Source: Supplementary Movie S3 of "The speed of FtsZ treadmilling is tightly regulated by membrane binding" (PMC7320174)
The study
The authors put purified, membrane-targeted versions of the E. coli division protein FtsZ (FtsZ-YFP-mts, FtsZ fused to YFP and a membrane-targeting sequence) on flat supported lipid bilayers. They change the membrane anchor, the GTPase domain or the C-terminal linker and ask how each affects the protein's organisation and dynamics. There are no cells.

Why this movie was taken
It belongs to the experiments on variants with altered membrane anchors. It most likely shows the variant with two copies of the E. coli MinD targeting sequence (2xmts); the caption does not say, and the other candidate is the variant with the FtsA targeting sequence. Single panel, TIRF microscopy; grey level is YFP fluorescence, so brighter means more FtsZ at the membrane. Protein about 0.5 µM, on E. coli polar lipid extract, with GTP and Mg2+. 101 frames; the paper gives 3 or 10 s between images without saying which applies here. No clock or scale bar is visible in the frames supplied.

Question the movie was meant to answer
How does FtsZ carrying this altered membrane anchor arrange itself on the bilayer, and does that arrangement change over time?

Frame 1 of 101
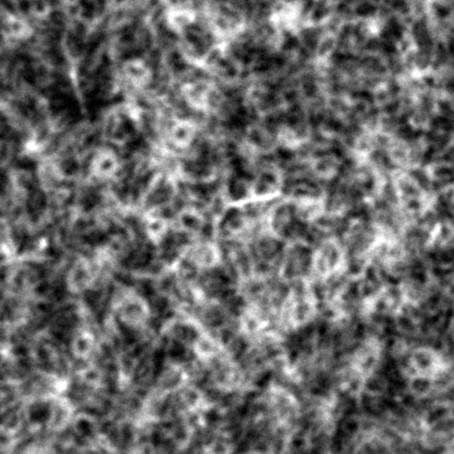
FtsZ, a bacterial tubulin relative, polymerises head to tail when it binds GTP, and here it does so directly on the lipid. The YFP replaces the part of the C-terminus that would normally recruit FtsA or ZipA, and an amphipathic helix inserts into the bilayer instead, so no partner protein is needed. In other work, GTP hydrolysis destabilises subunits at one filament end while new ones join the other, so filaments treadmill. With the standard single MinD-type anchor, curved filaments can gather into rotating rings about a micrometre across. This experiment changes the anchor. If it is the doubled helix, each subunit should grip the membrane more tightly, which could raise filament density, slow detachment or change how freely filaments bend and slide.

FtsZ has already assembled on the bilayer and covers it densely. Many filaments have closed into small rings around protein-poor centres, some isolated and many packed against neighbours, within a mesh of arcs and short strands. Curved assembly is therefore possible with this anchor. A few filaments instead lie straight, most clearly one intense rod that is probably a bundle of laterally associated filaments. A single frame cannot show whether the rings rotate or their subunits turn over.

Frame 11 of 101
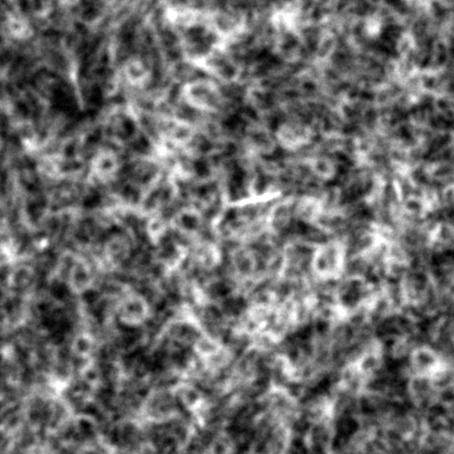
FtsZ keeps circulating around its rings without changing the overall arrangement: over ten intervals (30 or 100 s) brighter and dimmer stretches of rim travel clockwise, by roughly 10 to 12° per interval, while the bilayer stays densely covered. The motion is subtle because each ring keeps its place and size, including an isolated one left of the rod. Treadmilling of curved filaments that share one polarity would produce it, and rings of the single-anchor protein turn in the same sense (PMC5979038), although sliding of whole filaments would look similar.

The rings outlast much of the mesh around them, where arcs and strands are redrawn. A loop above the rod becomes better closed, a large ring below and to its right gains protein, and the small ring touching the rod opens and fades, so ring formation and loss run side by side.

The straight rod barely changes, which fits a laterally stabilised bundle that exchanges slowly. A second, much shorter straight segment sharpens at far right, probably a few filaments aligning side by side.

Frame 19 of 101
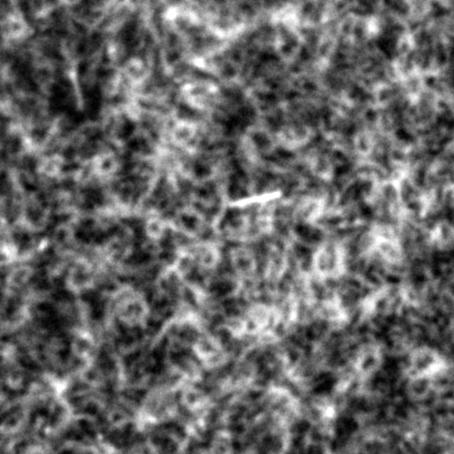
FtsZ keeps exchanging around ring sites that persist, and these eight intervals (24 or 80 s) show that gains at one site can be reversed. The large ring below and right of the rod, which had been gaining protein, stays in place but dims and its rim becomes more diffuse. The loop above the rod loses its clean outline, while the ring just below that loop and another below the rod's left end become better defined. The small isolated ring left of the rod persists. Subunits or short filaments are therefore probably being lost and replaced at sites that last longer than their contents.

The mesh changes faster: a thin curved strand emerges below the dense central patch, is clear for a few frames, then fades, and the protein-poor gap beside the patch partly fills. The short straight segment at far right broadens into a branched focus but keeps its place, so filaments probably join it there rather than leave. The rod stays put. Clockwise travel is strong around a few rings and absent from most others in this stretch, so the rings do not all turn steadily together.

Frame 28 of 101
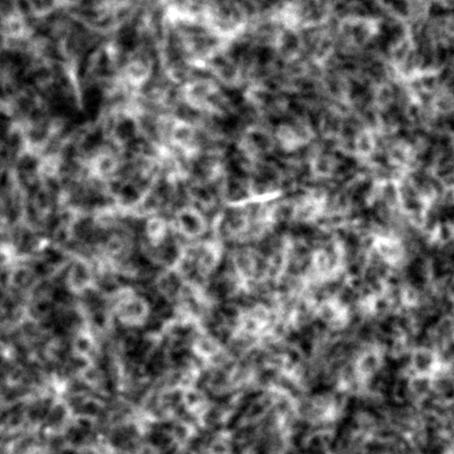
FtsZ is still building new rings in a bilayer that is already crowded, while older ones lose definition, so over these nine intervals (27 or 90 s) the pattern turns over without coarsening. Up and to the right of the rod, a faint loop gains a fuller rim, and beside it a second small ring closes where there had been only mesh; both are clear within about six intervals, then soften slightly. Short curved filaments probably meet and close there, fed by protein from solution or from neighbouring strands.

The ring below the rod's left end, which had become better defined, dissolves into strands, while another farther left keeps a clean rim around a protein-poor centre. The large ring below and right of the rod breaks up into a smaller loop with an outer arc. The isolated left ring becomes more diffuse without moving, and a brighter stretch of its rim travels clockwise meanwhile. Protein can therefore flow around a ring whose total is falling, probably because subunit loss outpaces addition. The rod persists, as does a thin straight strand far to its upper left, so some straight assemblies appear longer-lived.

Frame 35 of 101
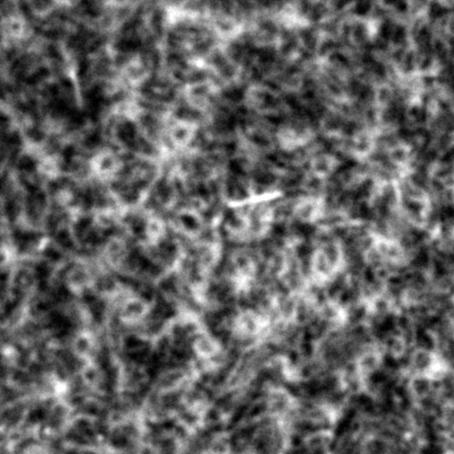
FtsZ refills some rings over these seven intervals (21 or 70 s) without the pattern coarsening. The isolated ring left of the rod regains rim protein around the same centre, which clears until about frame 33 and then partly fills again. The large ring that was breaking up below and right of the rod partly recovers as an elongated loop flanked by an outer arc, so its earlier disassembly was incomplete. Surviving filament fragments probably act as a template on which subunits or short filaments reassemble.

Open filaments turn over too. Below the rod, a short upright strand fades into the mesh, while protein builds up into a compact focus to its left, perhaps where several strands meet. The spiral at lower left keeps its central ring but its outer arm weakens, and protein still circulates clockwise around that ring, about 12° per interval. Its filaments therefore probably keep treadmilling while the site itself stays fixed. The rod and the upper-left strand again persist.

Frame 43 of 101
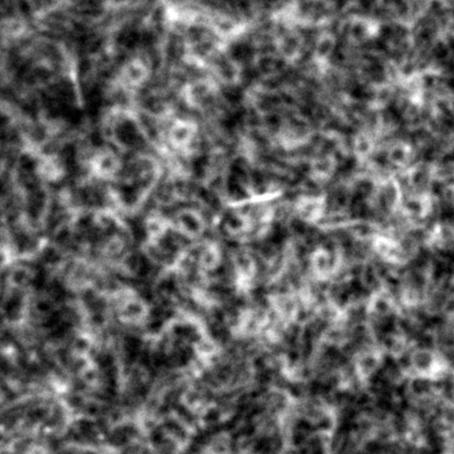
FtsZ is converting loose arcs into tighter curved assemblies at some sites while dismantling others over these eight intervals (24 or 80 s). The recovering loop below and right of the rod rounds into a smaller ring with an outer arm, like a coil. A filament longer than one turn could overlap itself this way, or a separate filament could lie alongside. A new small ring also closes below the rod's left end, while one in the dense patch farther below dissolves early into short strands.

Open filaments reorganise too: the roughly parallel strands beneath that patch gradually lose their alignment, probably through subunit loss or detachment. Right of the rod, a long, gently bent strand sharpens with a faint partner beside it. The shorter strand at far right keeps its place but bends into a hook, so a straight alignment can become curved without dissolving. The rod persists. Most of the clearest rings show weak clockwise travel of rim protein, but the coil does not, so its shape says little about which way its filaments grow.

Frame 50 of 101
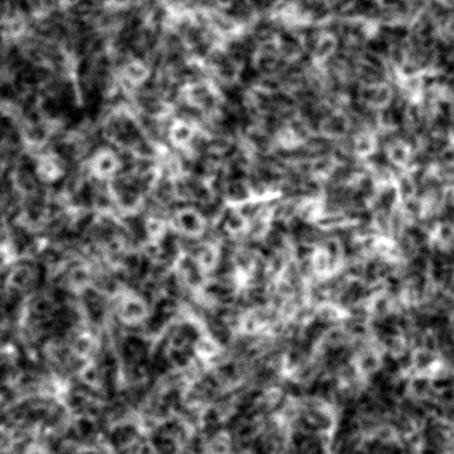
FtsZ keeps circulating around established rings over these seven intervals (21 or 70 s), while only modest rebuilding can be claimed. The isolated ring left of the rod and another below and left of the rod suddenly look fuller, but the whole image sharpens in one interval, between frames 44 and 45, so better focus rather than new protein explains that step. Around the ring below and left of the rod, brighter stretches of rim clearly travel clockwise, and most other clear rings share that sense. Treadmilling by filaments of one polarity is the likely cause, because exchange at random around the rim would give no common direction.

At far right, a small loop loses its outline beside the hooked strand, which thins along its middle but stays in place. The gently bent strand right of the rod shows a clearer parallel partner across a narrow gap, although part of that clarity also comes with the focus. The rod stays put, with short projections from its upper edge resolved again. The coil keeps its place and winding sense.

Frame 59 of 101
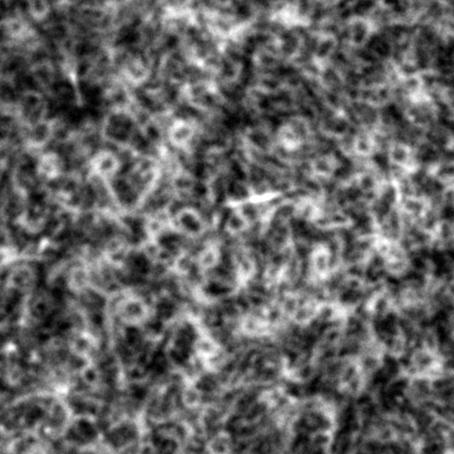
FtsZ rotates most clearly here: over these nine intervals (27 or 90 s) rim protein travels clockwise around nearly all the distinct rings, about 12° per interval, while neighbouring assemblies are unpacked and completed. The shared sense implies that curved filaments bind the bilayer in one orientation and grow the same way around.

The compact focus below the rod weakens, then resolves into a small loop with a bright strand along its side, which supports the idea that several strands overlapped there. To its right, the coil loses most of its outer arm and is left as a closed, elongated ring. Above and right of the rod, a diffuse patch gains a small ring late on, probably as short filaments curve and close.

The isolated left ring keeps a nearly constant rim while its centre gains protein, and a straight strand running from it sharpens. The paired strands right of the rod fade and shorten, so pairing alone does not ensure stability. The rod stays in place, and a thin, much fainter strand begins to show beyond its right end.

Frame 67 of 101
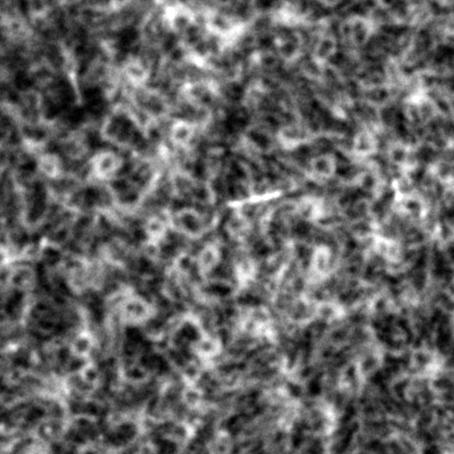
FtsZ keeps trading straight alignments for curved ones over these eight intervals (24 or 80 s), with no net coarsening. The paired strands right of the rod lose protein steadily and have almost merged into the mesh by the end, whereas above them a ring gradually closes around a protein-poor centre. Another ring becomes better defined at far right, beside a bright strand that shortens into foci. Short filaments probably bend and join at these sites, but whether they come from the dissolving strands cannot be told.

Closure is reversible: the small ring that had formed above and right of the rod opens into a shallow arc with a strand trailing from it, and the ring below the rod's left end loses its outline. The straight strand from the isolated left ring also fades, while that ring stays. The rod's edges become more even, so any filaments attached there were probably transient, but the faint strand beyond its right end gains protein, perhaps growing from it or docking there. Clockwise travel is strong around a ring near the lower right edge and weaker elsewhere.

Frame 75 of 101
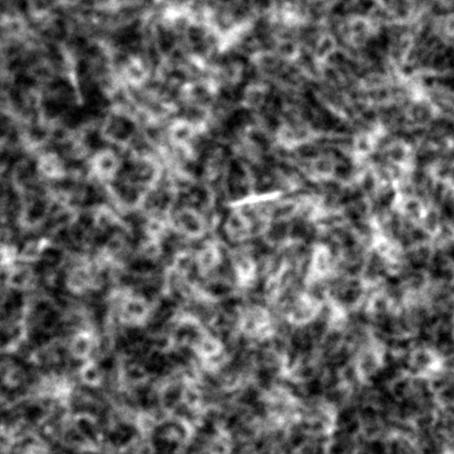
FtsZ keeps reusing some curved sites while newer rings fail, so over these eight intervals (24 or 80 s) the layer still turns over locally without coarsening. The ring below the rod's left end, which had lost its outline, closes again around a protein-poor centre, whereas the ring that had just formed right of the rod loses its rim and nearly merges into the mesh. Remaining fragments probably seed such recoveries, though new filaments could also settle there.

Farther below and right of the rod, FtsZ accumulates along a diffuse patch that becomes a bright, incomplete loop, while the small arc beside it fills into a compact focus by mid-interval. The coil-derived elongated ring and the isolated left ring both persist, so a few rings outlast many neighbours. Rim protein again travels clockwise around most of the clear rings, so their persistence is that of a pattern with moving contents.

At upper right, straight strands become clearer around a bright focus, perhaps filaments meeting or bundling there. The rod itself keeps its place and length.

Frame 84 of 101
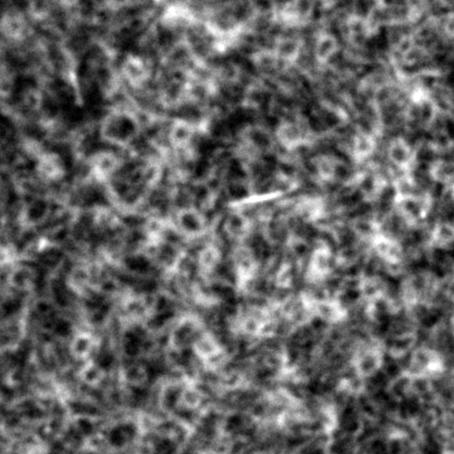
FtsZ is dissolving one curved assembly into a shared band while rounding up others, so over these nine intervals (27 or 90 s) the layer still remodels locally. The bright, incomplete loop below and right of the rod loses its outline after the first few frames. Protein then fills the space between it and the neighbouring focus and patch, leaving a crowded band with a small ring at its near end. Filaments probably fragment and intermingle there, although fresh binding from solution could also fill the gaps.

Just above this band, a straight oblique strand sharpens briefly, then gives way to a short, compact loop, another sign that straight alignment outside the rod is often short-lived. The isolated left ring dims as its centre fills, yet the remaining bright stretch of its rim moves clockwise, so loss of definition does not mean that motion has stopped. A wider ring above it gains a complete rim, so closed rings need not share one diameter. The ring below and left of the rod becomes rounder. The rod stays put and now runs on into the thin strand at its right end, while the coil-derived ring persists.

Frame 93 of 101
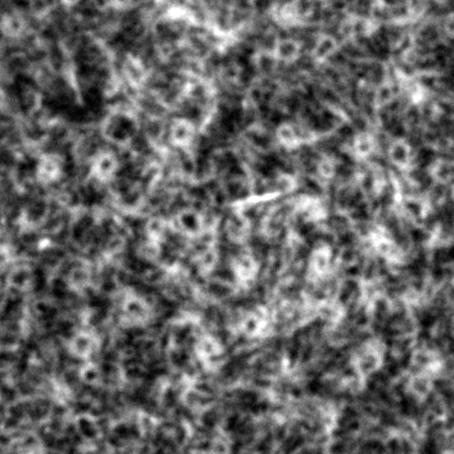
FtsZ is reorganising the crowded band below the rod rather than losing it: over these nine intervals (27 or 90 s) the band's total signal stays about level while its protein resolves into fine strands around small protein-poor gaps. The small ring at its near end keeps its place with a more distinct centre. Part of this detail arrives when the whole image sharpens between frames 89 and 90, but gaps were already opening before that step, so filaments are probably sorting into loops within the band. Above it, the short compact loop unravels into roughly parallel oblique strands, and to its left an elongated patch rounds into a ring.

The isolated left ring brightens only at the sharpening step, so its apparent recovery is mainly focus. Above and right of the rod, the open arc closes into a small ring with a strand trailing from it, and it continues to round after the sharpening, perhaps as a filament end curls on itself.

Rim protein travels clockwise around nearly all the clear rings, the isolated one included. The rod and the coil-derived ring persist.

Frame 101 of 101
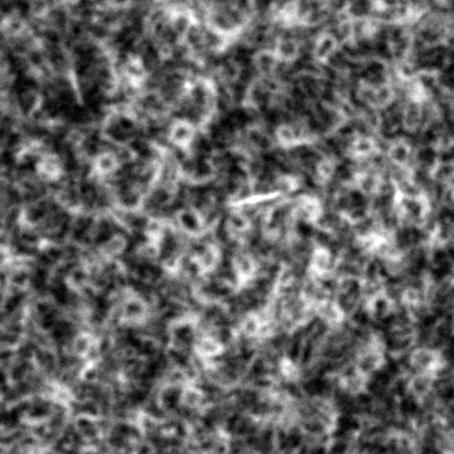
FtsZ is still exchanging ring and strand arrangements over these last eight intervals (24 or 80 s), with no net coarsening. The small ring at the near end of the crowded band loses rim protein and its centre becomes less distinct. Beside it, a straight oblique strand gradually sharpens, while finer parallel strands emerge in the protein-poor area below, probably as filaments align side by side. The focus next to them gains protein.

The coil-derived ring fills in, then reopens with a less even rim. The isolated left ring dims slightly as its centre fills, but protein still moves clockwise along its rim. At far right, filaments curve around a protein-poor centre beside the bright strand. The strand trailing from the ring above and right of the rod shortens while that ring stays.

Across the movie, then, this anchor supports a crowded layer of small rings that stay put while their rim protein circulates clockwise at about 12° per interval, as treadmilling of like-oriented curved filaments would produce. The rod persists throughout, probably as a slowly exchanging bundle, although a thin strand has been added beyond its right end.

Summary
FtsZ polymerises with GTP and here anchors itself to the bilayer by an added helix, so no partner protein is needed. The movie spans 100 intervals, about 5 min at 3 s or 17 min at 10 s. By frame 1 FtsZ already forms a dense layer of small rings, arcs and short strands, so initial assembly is not shown. Rings then stay in place while brighter and dimmer stretches of their rims travel clockwise as displayed, by about 12° per interval, or one turn in roughly 30. Around this motion the layer remodels locally without coarsening. Rings close by frame 28 (81 or 270 s), an arc becomes a coil by frame 43 (126 or 420 s) and a closed ring by frame 59 (174 or 580 s), and a crowded band forms by frame 84 (249 or 830 s) and resolves into finer strands by frame 93 (276 or 920 s). The straight rod persists to frame 101. Focus softens slowly and is restored abruptly after frames 44 and 89, so sudden brightening of rings at those steps is not biological.

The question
The movie answers most of it. FtsZ with this anchor forms a crowded mesh of small closed rings, arcs and short strands, with a few straight assemblies, and frames 1, 28, 50, 75 and 101 all share this pattern. It changes in two ways: rings open, close and re-form locally, and rim protein circulates clockwise, while the number and size of rings stay about the same. The circulation is hard to see by eye but appears as slanted stripes when rim intensity is followed over time, and randomly placed circles show no preferred direction. It is strongest in frames 50 to 59 and weaker in 11 to 19 and 59 to 67. In other work, single-anchor FtsZ also turns clockwise, at about 3.9° per second, and rings of a variant with reduced GTPase activity are static (PMC5979038). The rate here would be about 4° per second at 3 s intervals or 1.2° at 10 s, so whether this anchor slows the motion depends on the unknown interval. Treadmilling is the likely cause, but individual subunits are not resolved. Filaments fixed tightly and covalently near their other terminus grow straight (PMC6566678), so the rings here suggest that this anchor still leaves filaments free to curve. Without a matched single-anchor control or a confirmed variant, effects cannot be assigned to the anchor.

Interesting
1. Rings keep their sites while their contents move. Almost all the clearest rings share the clockwise sense, as expected if filaments bind in one orientation and grow from one end. The isolated left ring also lost protein and recovered around the same centre (frames 19 to 35) while focus was worsening, so that recovery is probably real; its brightenings at frames 45 and 90 are focus. Sparse single-molecule labelling would tell treadmilling from sliding, and photobleaching one ring would measure exchange.

2. The rod stays straight and fixed from frame 1 to 101, whereas the paired strands near it fade by frame 67. It could be a slowly exchanging bundle, or protein collected along a bilayer defect. A thin strand added beyond its right end from about frame 55 suggests that filaments can still join it. The persistence is certain, its nature is not. Photobleaching, lipid imaging and atomic force microscopy could distinguish them.

3. A coil became a closed ring (frames 43 to 59). Rings might mature when a filament overlaps itself and sheds its outer arm, though two separate filaments could look the same. This is one example, so confidence is low. Faster imaging at lower protein density, with sparse two-colour labelling, would test it.

